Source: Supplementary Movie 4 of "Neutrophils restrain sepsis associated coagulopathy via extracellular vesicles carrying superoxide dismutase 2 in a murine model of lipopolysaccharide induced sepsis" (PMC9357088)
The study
The authors inject mice with bacterial lipopolysaccharide (LPS), transfer neutrophils from donor mice into some of them, and test what this does to clotting, blood vessels and survival.

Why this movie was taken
It is one of four conditions filmed to compare blood flow in liver microcirculation. This anaesthetised C57BL/6J mouse received blood neutrophils from donors given low-dose LPS, then a lethal LPS dose, and was imaged 1 h after that dose. The other movies show PBS without LPS, lethal LPS after PBS transfer, and lethal LPS with argatroban (a thrombin inhibitor). Single panel, two-photon intravital imaging. Green: FITC-dextran, filling blood vessels. Red: injected DiD-labelled red blood cells; overlap looks orange. Described as real time, acquired at 30 frames per second; no clock is printed. The paper does not say whether red is shown live or accumulated as tracks over time. Scale bar 100 µm.

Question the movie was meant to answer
Where do labelled red blood cells travel within the liver vessels in this condition, and how much of the vessel network do they cover?

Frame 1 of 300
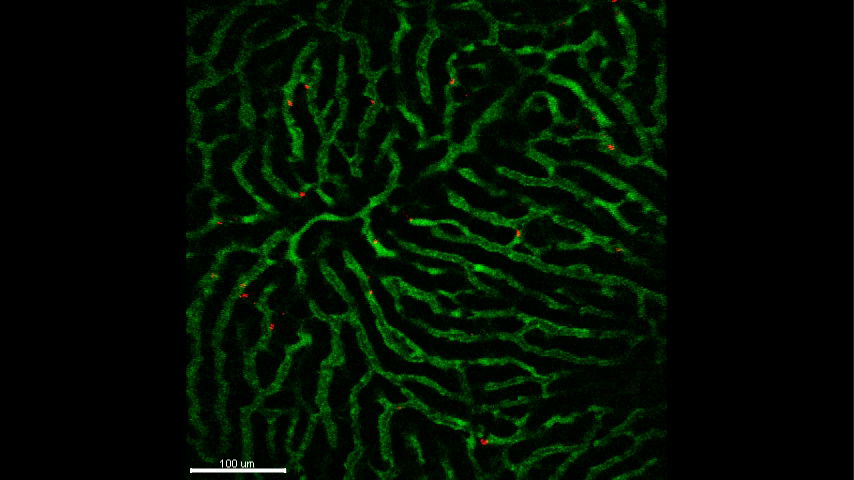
This is the liver's microcirculation: sinusoids about 10 µm wide, filled with FITC-dextran in the plasma, branching and rejoining between unlabelled dark cords that are mostly hepatocytes. Normally, portal and arterial blood percolates through these leaky capillaries toward a central vein, and red cells pass almost in single file while hepatocytes exchange solutes with plasma. Many sinusoids here are oriented around a region near the middle of the field, suggesting a lobular pole, but one frame cannot show flow direction or tell a portal from a central vessel.

In sepsis, LPS can induce tissue factor on monocytes and endothelium, and activated neutrophils can promote thrombin and fibrin formation, so microthrombi may block sinusoids. The movie tests how well red cells perfuse this network 1 h after lethal LPS in a mouse given neutrophils from low-dose-LPS donors.

At this moment dextran fills much of the network, so plasma has reached most visible sinusoids, though that does not prove they are flowing now. About twenty DiD-labelled spots, many roughly cell-sized, lie scattered across separate branches without obvious large clusters. They are only a sample of all red cells, and whether they are moving or lodged is still unknown. Places where sinusoids end abruptly could be blockages, but vessels leaving the thin optical plane would look the same.

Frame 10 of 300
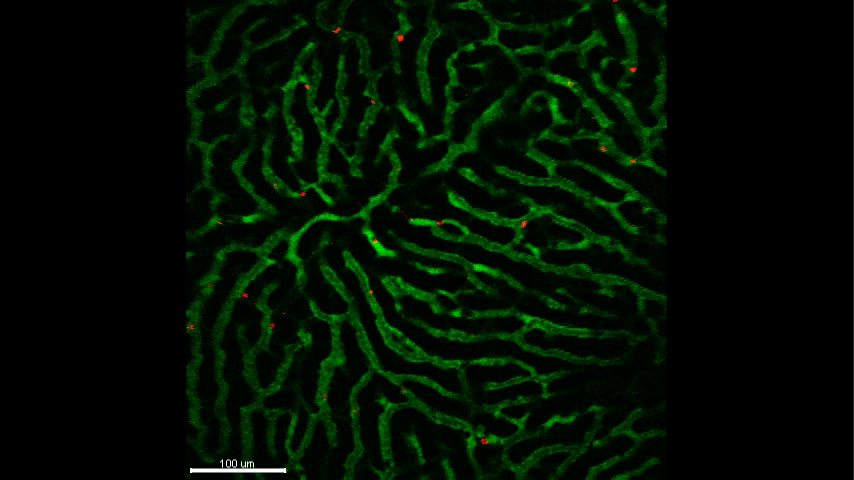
Blood is flowing through much of this network. Over about 0.3 s, many DiD-labelled red cells leave their starting sinusoids while others appear in different branches on several sides of the field. Positions clear once a cell has passed, so the label here is live rather than an accumulated track. One cell, in the outer sinusoid beside the hooked vessel near the end of the broad diagonal vessel, can be followed for a few frames; it advances outward roughly 8 µm per frame, or about 240 µm/s if the stated rate holds. Most others jump too far to be matched, so overall flow direction stays unresolved.

About ten labelled spots stay fixed, some inside sinusoids and some beside them. These may be red cells held by adhesion or microthrombi, or cells and fragments captured by Kupffer cells, the liver's resident macrophages; tiny static points could be debris or autofluorescence. Dextran stays largely unchanged around them, and none is visibly collecting more cells. Local arrest therefore coexists with perfusion, but this interval is too short to show which unvisited branches are blocked.

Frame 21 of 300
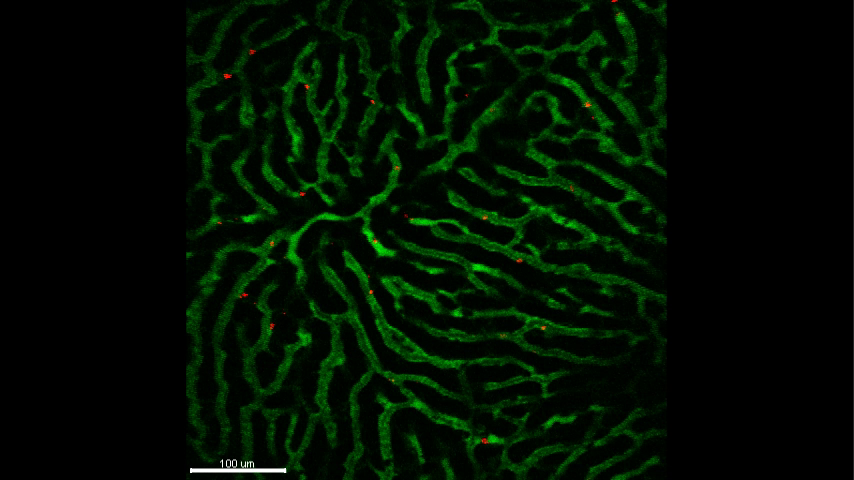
Red cells keep passing through many sinusoids, but not at a steady pace. In the sinusoid that leaves the small loop right of centre, a DiD-labelled cell moves outward, nearly pauses for four frames, then jumps about 18 µm in one frame. In the outer sinusoid beside the hooked vessel, the cell already being followed stops, backs up about 20 µm toward the middle, then turns and speeds up to about 22 µm in its last step, roughly 650 µm/s at the stated rate. It is present in every frame with small steps, so this is almost certainly one cell whose flow briefly reversed. Such stop-and-go movement probably reflects shifting pressure between interconnected branches, or cells squeezing past leukocytes or the wall, and is not specific to clotting.

Outward travel in two branches hints at supply from the middle, but cannot yet identify a portal vessel.

Cells also cross branches on the far sides of the network, widening the covered territory. About ten spots remain fixed without visibly growing, so retained cells or fragments still coexist with flow, and no spreading obstruction is evident over this 0.4 s.

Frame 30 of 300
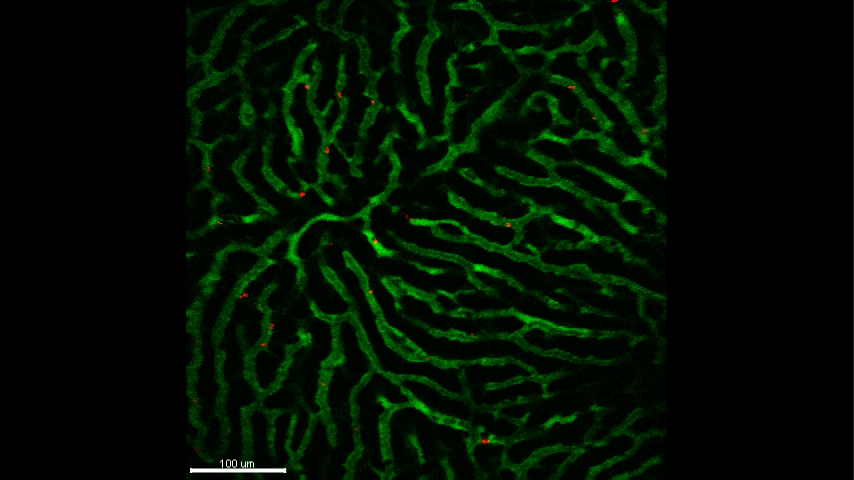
Red cells are still streaming through this network, and the clearest track now runs outward. In the outer sinusoid that begins near the end of the broad diagonal vessel, a DiD-labelled cell enters and moves away from the middle at about 10 µm per frame, roughly 300 µm/s at the stated rate. An earlier labelled cell had already cleared this sinusoid, so the channel is being reused. Other apparent outward jumps are larger, 30–50 µm in one frame, but could be different cells. Together with the earlier outward track, this makes a portal inlet near the middle more likely, though still unproven.

Labelled cells also appear briefly in sinusoids on the other sides, so perfusion is not confined to one sector. About a dozen spots hold position without visibly growing. One of them lies partway along this same outer sinusoid, and the earlier cell was last seen beyond it, so that spot leaves room to pass; local retention has not visibly stopped the wider flow.

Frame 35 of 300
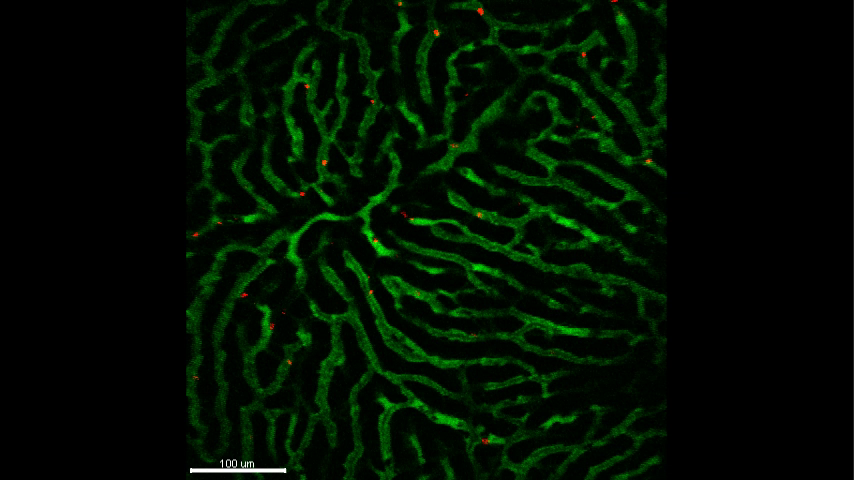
Red cells keep passing through the network, and several channels carry more than one within about 0.17 s. The labelled cell followed outward in the outer sinusoid continues away from the middle, covering about 13 and then perhaps 19 µm per frame, or roughly 400–600 µm/s. A parallel sinusoid then shows a similar outward sequence. Labelled cells appear twice in the broad diagonal vessel, with others near its outer end in between, which fits outward supply although their identities are uncertain. A short sinusoid on another side shows a small inward shift, so portal inflow from the middle remains only probable.

In the sinusoid holding a retained spot on the opposite side, dextran brightens and stays brighter for several frames. Plasma has probably replaced unlabelled blood cells there, since cells exclude dextran; this could be flow past the spot or plasma left behind by a partial obstruction. About a dozen spots remain fixed without visible growth, while passing cells continue to use neighbouring branches.

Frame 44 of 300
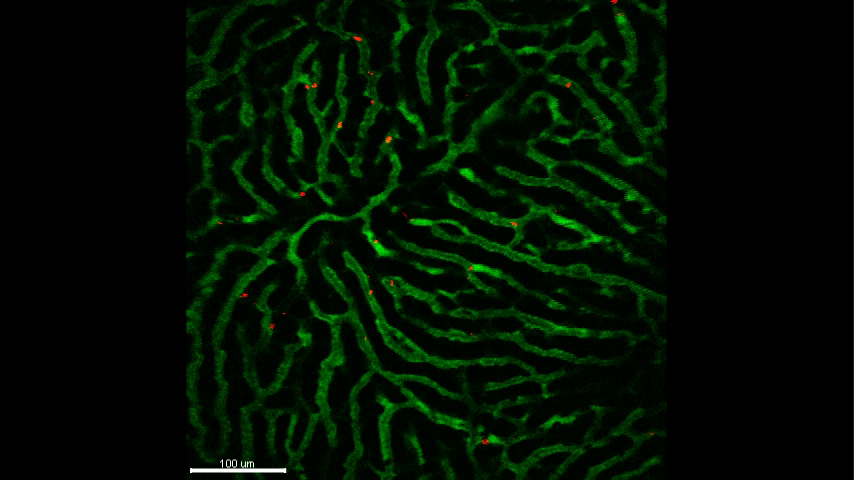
Blood appears to be fanning outward from the middle of this network in at least three sectors, making a portal-type inlet there more likely. In the long sinusoid below the central arch, a labelled red cell seems to run outward and turn into a side branch, covering about 65–70 µm per frame; another repeats the upper part of that route about 0.2 s later. If each sequence is one cell, speeds reach 1–2 mm/s, fast for a sinusoid, so successive different cells remain possible. Shorter steps of about 20 µm, also outward, occur to the right and above the centre, where several cells arrive together.

In the sinusoid holding a retained spot below and left of the arch, bright dextran dims within two frames and stays dim. Unlabelled blood cells have probably replaced a plasma-rich stretch, favouring continued exchange over trapped plasma, although a small focal shift could contribute. About a dozen spots stay fixed without growing, so local retention is still not stopping perfusion.

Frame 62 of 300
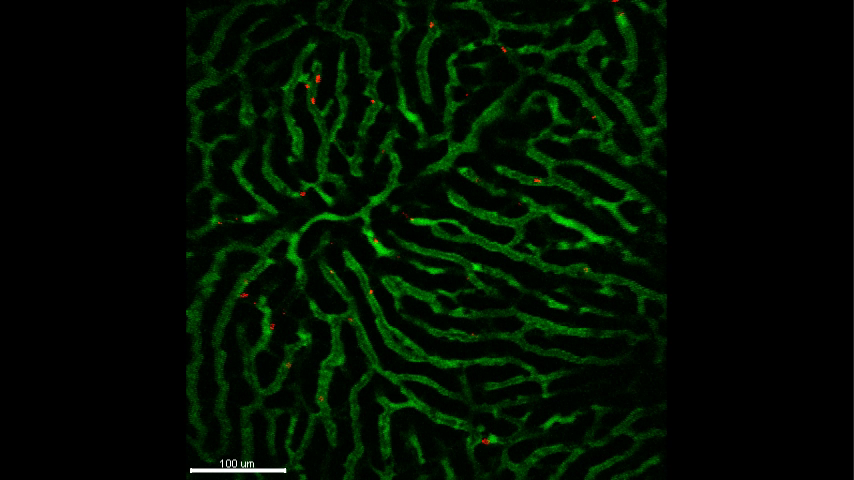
Blood keeps refreshing many sinusoids, but one beside them is close to standstill. To the right of centre, labelled red cells appear at the same branch three separate times in about 0.5 s, with clear plasma between them, so this path is repeatedly reused. Nearby, a dextran-bright stretch just beyond a labelled cell fades within about 0.5 s, probably as unlabelled cells replace plasma-rich fluid. Farther out in the same sector another bright stretch persists, and the unlabelled cells that show as dark gaps within it barely move while cells in the parent sinusoid stream past its mouth. Flow there has nearly stopped, leaving a cell-poor plasma column; a leukocyte plug, clot or balanced pressure at its two ends would all do this.

Below and left of the arch, the sinusoid with a retained spot brightens again, so its earlier dimming was not lasting; this favours intermittent exchange past the spot over complete blockage. In the long sinusoid below the arch, a labelled cell appears to reach another fixed spot and then clear it. Two labelled cells newly join a fixed spot in the upper-left network, too briefly to call accumulation. Most other retained spots are unchanged, and no spreading obstruction is visible.

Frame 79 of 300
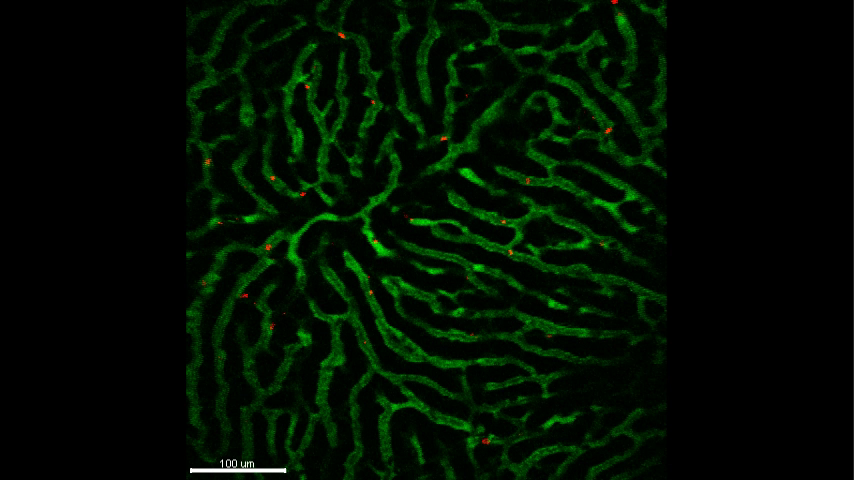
A stalled sinusoid starts flowing again. On the right, the dextran-bright stretch whose cells had been nearly motionless holds until late in the interval, then within two frames refills with moving unlabelled cells and stays dim. Release within about 0.1 s means the standstill was reversible, so a loosened leukocyte or a pressure shift fits better than a firm clot. The sinusoid with a retained spot below and left of the arch also loses its dextran for three frames and recovers to its usual level, a second cycle that further favours intermittent flow past the spot. A blind-looking segment beside the broad diagonal vessel does the reverse, brightening and staying bright; either plasma skimming or a stalled column could explain that.

The two labelled cells beside the fixed spot in the upper-left network are gone within 0.1 s, so they were passing, not accumulating. Several cells also clear one upper sinusoid together, and the branch right of centre is revisited repeatedly. Labelled cells now occupy several left-hand sinusoids, extending sampled coverage, while most retained spots neither move nor grow.

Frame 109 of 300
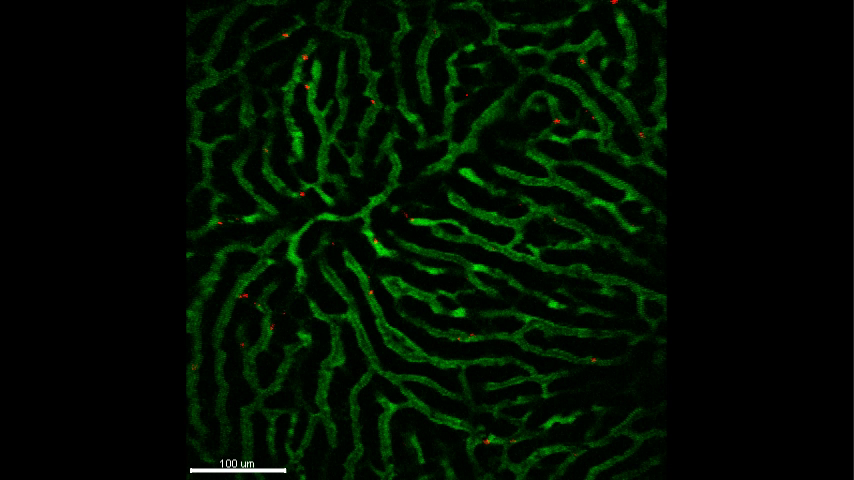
A labelled red cell lodges in the upper-left network, and flow behind it almost stops. The cell travels outward along its sinusoid, slows just above a long-fixed spot in the neighbouring sinusoid and then stays in nearly the same place for about 0.5 s. As it halts, the unlabelled cells behind it, which had been passing too fast to follow, become visible as separate dark shapes creeping forward. The adjacent sinusoid slows and becomes dextran-bright at the same moment, so the two probably share an outlet that is now restricted. The labelled cell may be the plug, or may have run up against an unlabelled leukocyte or small clot ahead of it; the labels cannot tell.

Elsewhere, labelled cells appear together below the central arch, some beside a fixed spot, and are gone about 0.2 s later while the spot remains. Right of centre, the sinusoid that had restarted stalls and fills with plasma again for about 0.3 s, then clears, so interruptions there are brief and repeat. Several short bright segments nearby barely change over the full second, consistent with stalled plasma or steady cell-poor flow. Most older spots persist without visible growth, and labelled cells still reach far-apart sectors.

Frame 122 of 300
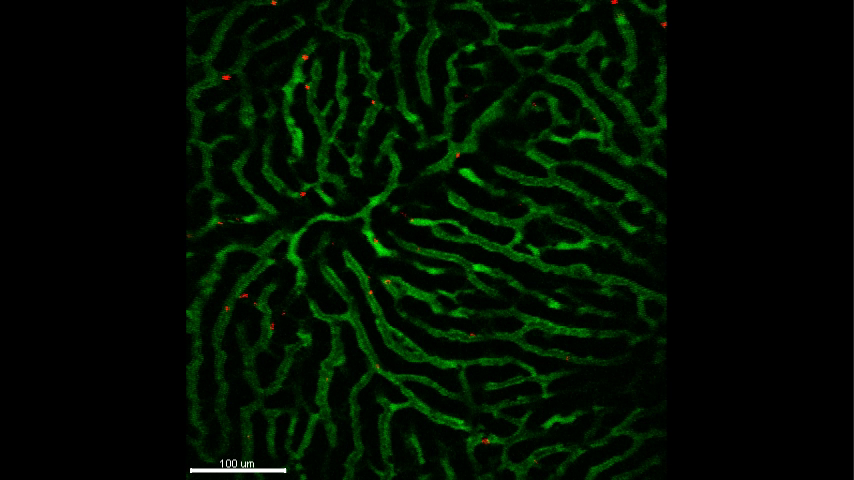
Flow returns behind the held cell, although the cell itself does not leave. Early in the interval the unlabelled cells in its sinusoid speed up again, and the neighbouring sinusoid loses its plasma brightness within the same few frames. Blood probably escapes by the cross-link between the two, around the held cell. The labelled cell has now stayed for about 1 s, which favours adhesion or lodging over a brief pause but does not show a clot.

Right of centre, one short dextran-bright segment dims, partly refills with plasma and dims again within about 0.3 s, probably as unlabelled blood cells enter it in bursts; permanently stalled plasma no longer fits that segment. A nearby cross-branch brightens instead, while other bright segments persist unexplained.

In a lower-right sinusoid, a labelled red cell lies against a fixed spot in one frame and is gone in the next, and another appears about 17 µm beyond it four frames later while the spot remains. That spot evidently leaves room for flow, whether it is an adherent red cell or material held by a Kupffer cell. Labelled cells still reach widely separated sectors.

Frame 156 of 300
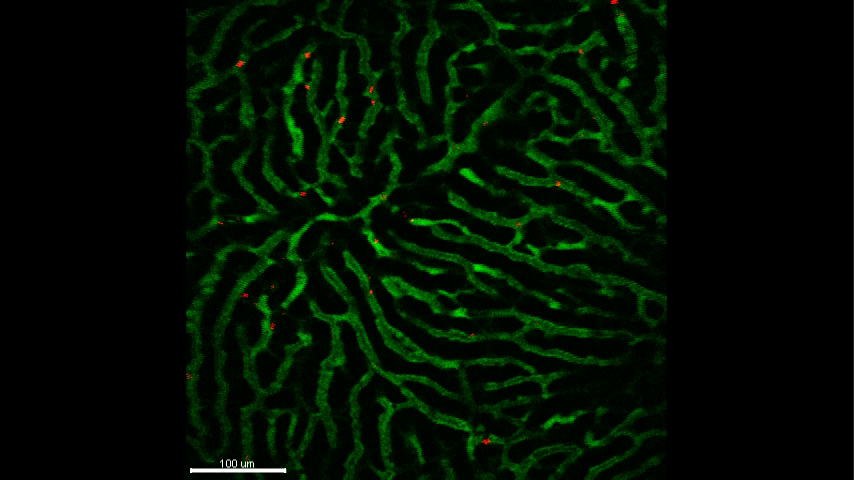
A sinusoid that had been closed to plasma opens at the arch. Dextran advances outward along the arch's lower limb by about 35 µm over roughly 0.6 s, until the column ends close to a small fixed spot. About 0.2 s later unlabelled blood cells appear in the limb and keep passing, where none could be seen moving before. Something at its far end probably gave way, such as a leukocyte or packed cells filling the lumen, or pressure rose enough to widen a narrowed vessel; a clot loosening would look the same. No labelled red cell enters the limb or the arch.

Two sinusoids over, labelled cells recur three times in about 0.6 s. In the long sinusoid, a labelled cell appears above the fixed spot and one shows up well beyond it 0.2 s later, so that spot probably still lets cells by.

The upper-left held cell has now stayed about 2 s, shifting only a few micrometres. A second labelled cell enters the same sinusoid, travels outward at roughly 5–18 µm per frame, and disappears some distance short of it, probably through the cross-link. This strengthens the case for adhesion or lodging with flow diverted around it, yet nothing visibly builds up on the held cell, and dextran cannot reveal fibrin.

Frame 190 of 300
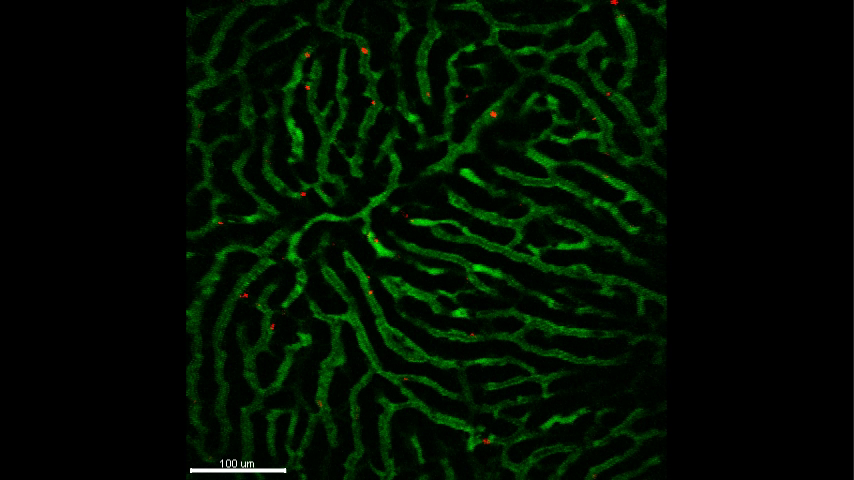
Blood keeps supplying the network from the middle, and the newly opened lower limb of the arch now carries cells. Unlabelled cells make its dextran patchy through the whole interval, so the limb is a working though plasma-rich channel rather than a lasting blockage. Labelled cells recur at the fork where the sinusoid above meets the arch, but none enters the arch itself. The sinusoid with a retained spot below and left of the arch also loses and regains dextran, so it continues to exchange.

In a long sinusoid on the left, a bright bolus of cell-poor plasma travels outward, followed by a stretch over 100 µm long with almost no dextran, and the vessel refills from its inner end within about 0.4 s. A train of tightly packed blood cells, or a briefly narrowed lumen, would give that gap. In the broad diagonal vessel, a labelled cell probably moves about 60 µm outward in one frame. Steps of this size run outward roughly four times as often as inward over the sequence so far, making a portal-type inlet probable.

The upper-left held cell has now stayed about 3 s, so firm adhesion or lodging is more likely than slow passage. It and most older spots gather no visible labelled cells, and some bright segments right of centre remain unexplained.

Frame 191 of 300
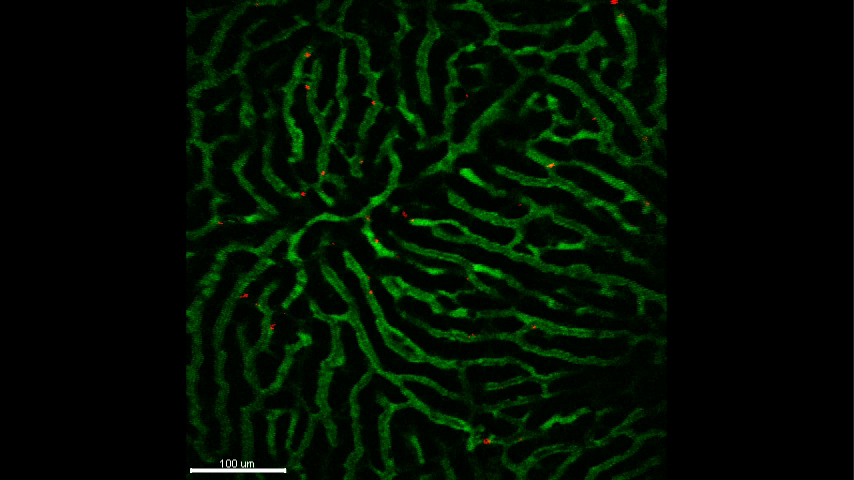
Moving red cells are replaced across the network within a single frame, about 33 ms, while the plasma pattern hardly changes. Labelled cells vanish from the broad diagonal vessel and an upper sinusoid, and others appear at a branch point right of centre, in outer right-hand sinusoids and in the upper-left network, so perfusion still reaches widely separated branches. None can be matched with confidence across the gap, so this step adds no flow direction. The cell in the diagonal vessel is gone, as expected if cells there move tens of micrometres per frame.

A labelled cell now sits at the fork where the sinusoid above meets the arch and the short branch holding a fixed spot. It has not been seen to go into either, so which path labelled cells take there is still open. The upper-left held cell and the other retained spots stay put, so arrest remains local beside fast flow.

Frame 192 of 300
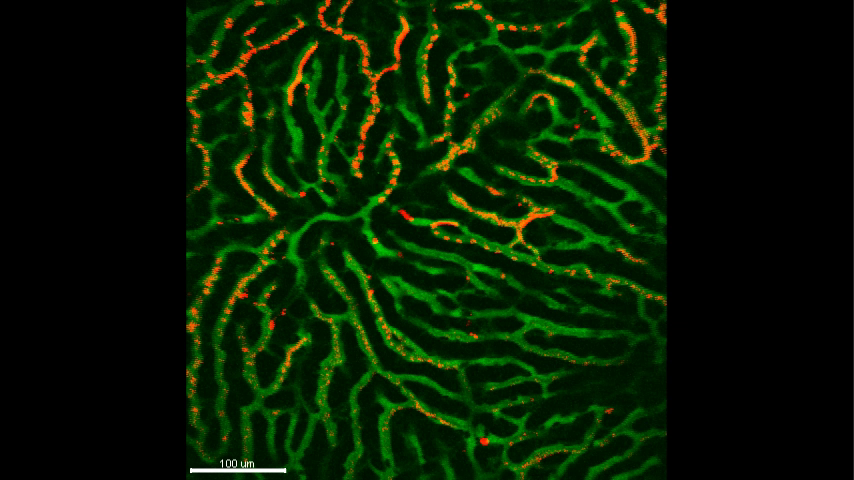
The labelled red cells have not suddenly filled the liver. No flow could add so many positions in 33 ms, so the movie has switched to accumulated DiD tracks over smoothed dextran. The live label holds through frame 191. Every moving cell shown in frames 1–11 lies on these tracks but only about a third of later ones do, so the map sums a period starting with the movie and ending near frame 11.

That short stretch of live frames contained far too few cells to draw this map. The live part therefore probably showed only about one recorded frame in ten, and its seconds and speeds are those of sped-up playback. One-frame steps of 50–60 µm would have meant about 1.5 mm/s, against roughly 0.4 mm/s for red cells in rat sinusoids (PMC1550823).

The tracks cover about 15% of the dextran-filled area but nearly every side of the network, including the broad diagonal vessel. In a long sinusoid right of centre, dashes about 10–25 µm apart may mark one cell per recorded frame. Near-continuous streaks in several upper-left sinusoids suggest slower cells or repeated passages. Retained spots remain compact, consistent with arrest. Many right-hand and lower branches, and the arch, have few or no tracks despite dextran filling; reduced red cell entry or obstruction could explain this, but so could a short window and sparse labelling.

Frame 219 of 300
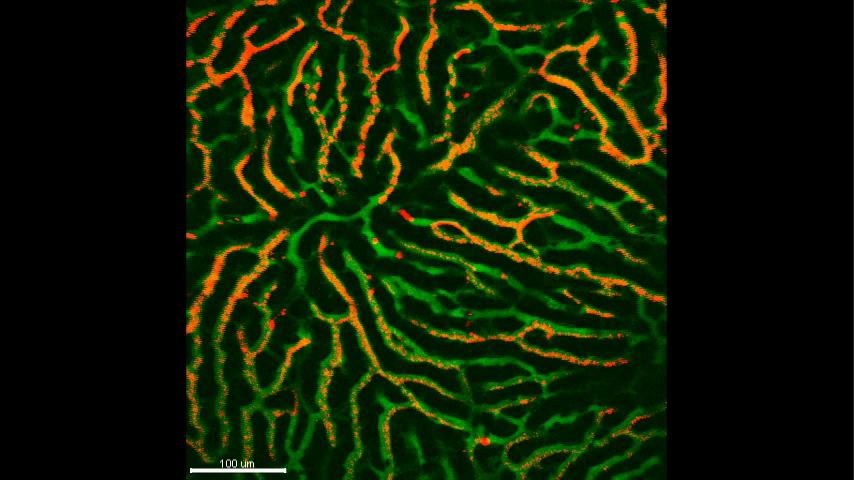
Red cells reach much more of this network than the earlier map implied. The tracked share of the dextran-filled area doubles to about one third: the long limb of the outer loop and its link to the neighbouring branch now hold nearly continuous DiD tracks, as do sinusoids below the arch, and two parallel upper-left sinusoids and several long right-hand and lower ones have gained dashed ones. Few tracks in those branches mostly reflected sparse labelling and a short window, not obstruction. The map first held still, then jumped in one frame, and it now includes every moving cell shown up to about frame 32, so it sums a longer recording; the label times do not measure how quickly cells spread.

Dashed tracks in the upper-left pair resemble brief passages, while filled tracks mark repeated or slower traffic. The arch, the short branch below its fork and some short segments right of centre remain track-free. In the live frames summed here the arch held bright dextran with no visible moving cells, so nearly still plasma, skimming or partial obstruction could each explain its gap. Retained spots stay compact as neighbouring channels fill, so arrest still looks local amid broad perfusion.

